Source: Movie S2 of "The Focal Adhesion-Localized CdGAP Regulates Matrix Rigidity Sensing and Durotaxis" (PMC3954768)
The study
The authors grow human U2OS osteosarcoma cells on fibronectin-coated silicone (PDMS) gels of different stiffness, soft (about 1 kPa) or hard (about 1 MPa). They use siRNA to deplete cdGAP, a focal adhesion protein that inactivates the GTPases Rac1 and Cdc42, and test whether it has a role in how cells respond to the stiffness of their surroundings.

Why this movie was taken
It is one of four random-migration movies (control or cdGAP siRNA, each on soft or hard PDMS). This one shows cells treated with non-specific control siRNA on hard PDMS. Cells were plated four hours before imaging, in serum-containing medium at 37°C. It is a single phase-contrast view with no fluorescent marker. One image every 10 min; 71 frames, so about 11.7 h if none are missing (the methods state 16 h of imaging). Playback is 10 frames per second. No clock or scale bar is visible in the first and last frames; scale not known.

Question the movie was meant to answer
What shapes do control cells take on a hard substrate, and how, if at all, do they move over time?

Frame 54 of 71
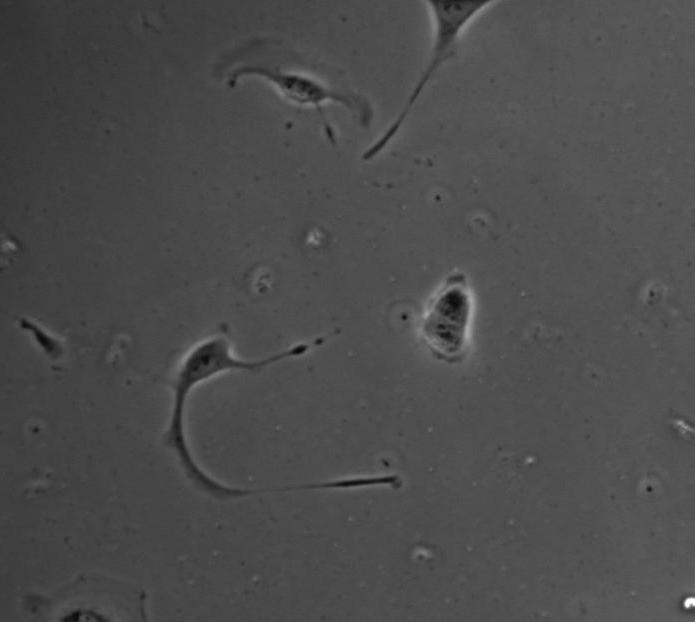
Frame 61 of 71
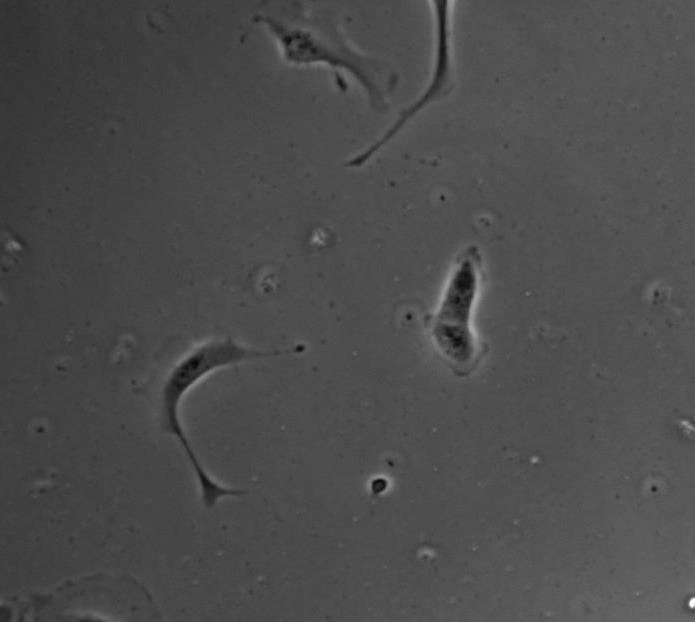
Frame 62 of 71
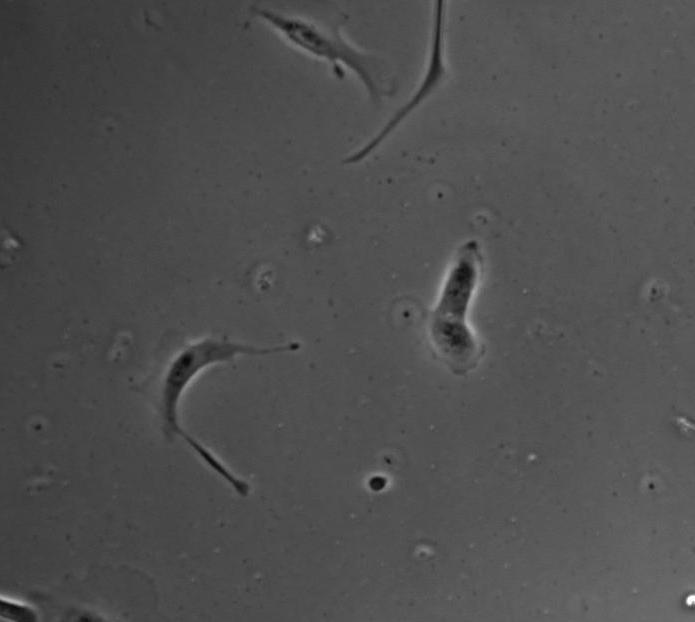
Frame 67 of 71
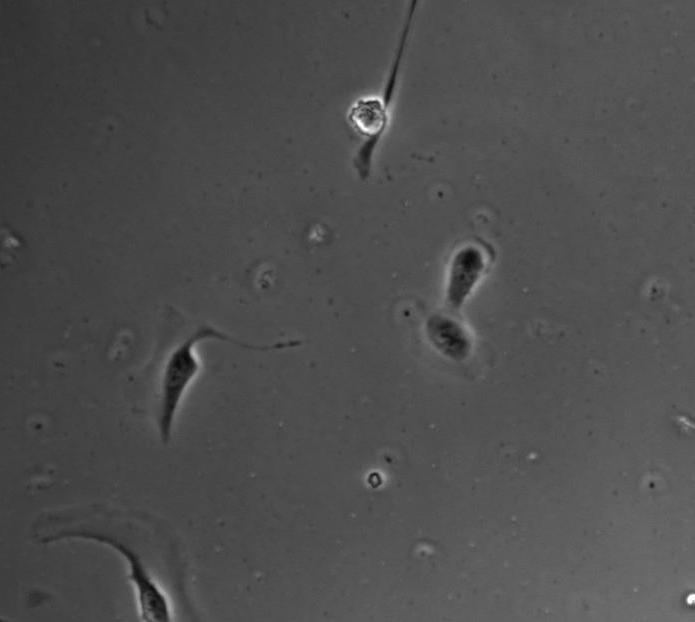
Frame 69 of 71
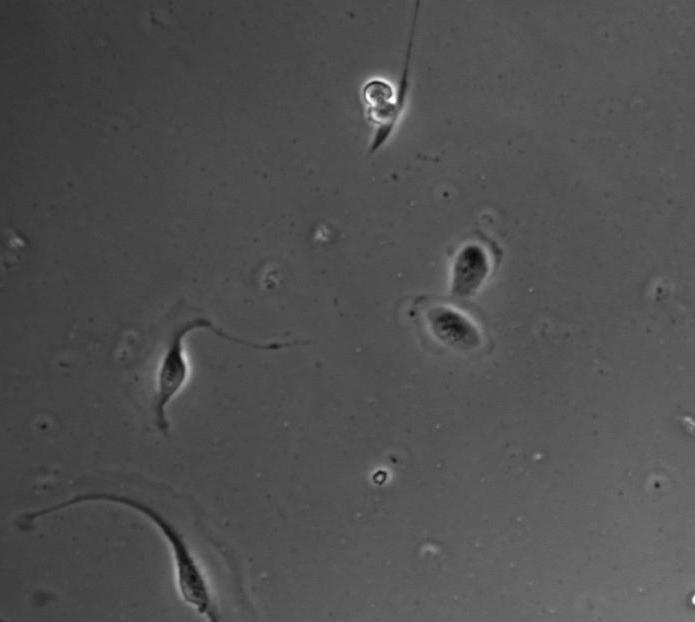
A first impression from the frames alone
A broken-off arm piece contracts toward its old anchor, rounds, sharpens again, then turns pale-centred. Seen: the taut arm parts along its shaft near the cell between frames 54 and 55, while the outer tip stays in place. By frame 57 the long piece has shortened to a compact body near its former outer anchor. It is round at 59-61, oval or pointed at 63-65, and a small pale-centred ring at 67-71. Established: anucleate cell fragments can reseal and keep working actomyosin. Inference: adhesion outlasted the shaft, and the fragment probably contracted under its own power. The second change of shape after rounding is hard to explain by elastic recoil alone. The pale-centred end state could be rounding up, swelling or death. The movie may therefore show an anucleate fragment from scission to loss of activity.

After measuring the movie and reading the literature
Torn-off cell arm gathers itself, reshapes, rounds up
When one crawling human cancer cell tore off a long arm, the piece left behind took more than ten minutes to gather into a blob, changed shape again over the next hour, then became a small pale-centred ball; one other piece, on soft gel, ended the same way, but two smaller pieces were lost from view without doing so.

The cause was not tested: no myosin inhibition, fast imaging, nuclear or viability label exists for this movie. What follows is one piece measured closely and three compared with it.

A crawling U2OS cell on hard gel drags two long arms. Over frames 45-54 the lower arm pulls straight; the part next to the cell thins while material collects in the outer half. Between frames 54 and 55 it parts and a gap opens. The first reader's account of what follows holds up in the pixels.

Measured against a debris speck, the piece's length goes 131, 115, 82, 24.5, 22.7 px over frames 54-58. The loss per interval grows before it stops, unlike free recoil. The outer end slips about 10 px; the inner end travels most of the way. A foot stays at the old anchor until frame 59. This fits a piece under tension that shortens as its inner adhesions let go. It does not prove active contraction: the largest step falls inside one interval, here and in the S1 piece, as stored tension released suddenly would do.

After rounding at frame 60 (aspect 1.2) the piece lengthens to 2.1 at frame 64 along a turned axis. That is better evidence of activity, though tumbling of a loose oval is possible. Between frames 66 and 67 the centre turns from dark (-60) to bright (+44) and the outline shrinks: rounding and lifting, or death. The brightness then fluctuates, and a brief pale spot at frame 64 had reversed, so the end is less clean than first described.

On soft gel, a piece left by a control cell, free by frame 49, gathers over about two hours, keeps changing outline (16 to 30 px long over frames 65-69), and is a pale ring at 71-72. So 2 of 4 detached pieces followed complete the sequence. The other two, both smaller and in this movie, compacted but were lost without a ring, and one gathered toward the departed cell rather than an outer anchor. With cdGAP siRNA, rods left by an arm merged and were reeled back. The event is therefore not confined to hard gel; frequencies cannot be compared.

In the passages searched, the paper says nothing of broken pieces; Figures 1 and S1 plot whole cells. The nearest paper opened shows dendritic cells tearing into migratory cytoplasts when retraction fails; bacterial effectors cause similar fragmentation. The finding is real, but a new case of a known kind. What is left as new is the followed fate, in two pieces.

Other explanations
1. Stored tension released in steps as adhesions let go: about 40% as a major part of the shortening. For: the one-interval collapses above; at frame 56 the piece is a straight uniform rod, as if held at both ends. Against: does not explain elongation along a new axis at frames 63-66. It can act together with the main explanation, so the percentages need not sum to 100.
2. Still joined to the cell by a submicron tether: under 10%. For: phase contrast would miss it. Against: the piece shortens away from the cell and a clear gap is seen.
3. Late reshaping is passive, a loosely held oval tumbling or a dying piece blebbing: about 30%. For: the foot is gone after frame 59-60, the centroid wanders, and a transient pale spot at frame 64 could be early damage. Against: pointed ends and a neck at frame 64; repeated outline changes in S1.
4. Pale ring is an optical effect of rounding and lifting, with no change in health: about 30%. The shrinking outline argues against simple swelling. The movie cannot separate rounding from death.
5. Floating debris: under 3%; the piece is followed from the arm.

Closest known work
Nearest opened: PMC7265309 (passages). Dendritic cells with depolymerized microtubules or lacking Lfc fail to retract competing protrusions, rupture into motile pieces and self-fragment into migratory cytoplasts. Same: failed retraction tears off a piece that stays active. Different: leukocytes in branched channels, pieces that migrate. Left as new: only the frame-by-frame fate of a small piece from control U2OS cells on flat gel, ending as a pale ring in 2 of 4 pieces.
PMC7842913 (passages): Bartonella BepC causes failed rear retraction, elongation and fragmentation via GEF-H1/RhoA; the passages read do not follow a piece's fate.
PMC7500557 (passages): enucleated fibroblasts and fibrosarcoma cells reattach and are not softer than normal cells; whole cells enucleated by centrifugation.
PMC12341899 (passages): enucleated amoebae migrate; cites fibroblast cytoplasts that polarize and migrate on flat surfaces.
Abstract openings only: PMC11042361 and PMC12376581 (tumour cells shed nucleus-free fragments in capillary-sized channels); PMC4552846 (cut anucleate pieces bleb); PMC11473597 (migrasomes on retraction fibres).
From memory, not tested: Albrecht-Buehler, about 1980, on small fragments of human fibroblasts that move and bleb without a nucleus. It would make most of this known; the search did not reach it.

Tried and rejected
Stage jitter as source of motion: a fixed speck was used instead of phase correlation, which was unsteady as cells entered its region. Repeated frames: none. Simple swelling as cause of the pale centre: outline shrinks. A jump from 23 to 78 px in the S1 piece at frame 57: rejected as re-extension, because thresholding merely joined the two ends of one dumbbell. "Gathers toward the old outer anchor" as a rule: rejected, since the small piece at frames 8-15 moved toward where its cell went (about 27 px in x, 20 px in y, uncorrected for jitter). A fixed order in all pieces: rejected, since one small piece was no longer found by frame 17, and the other compacted, re-lengthened from about 11 to 38 px (frames 23-31) and was gone at 33. S4 crescent as a free cytoplast: rejected, tethered. A recoil time constant is impossible at 10-min sampling.

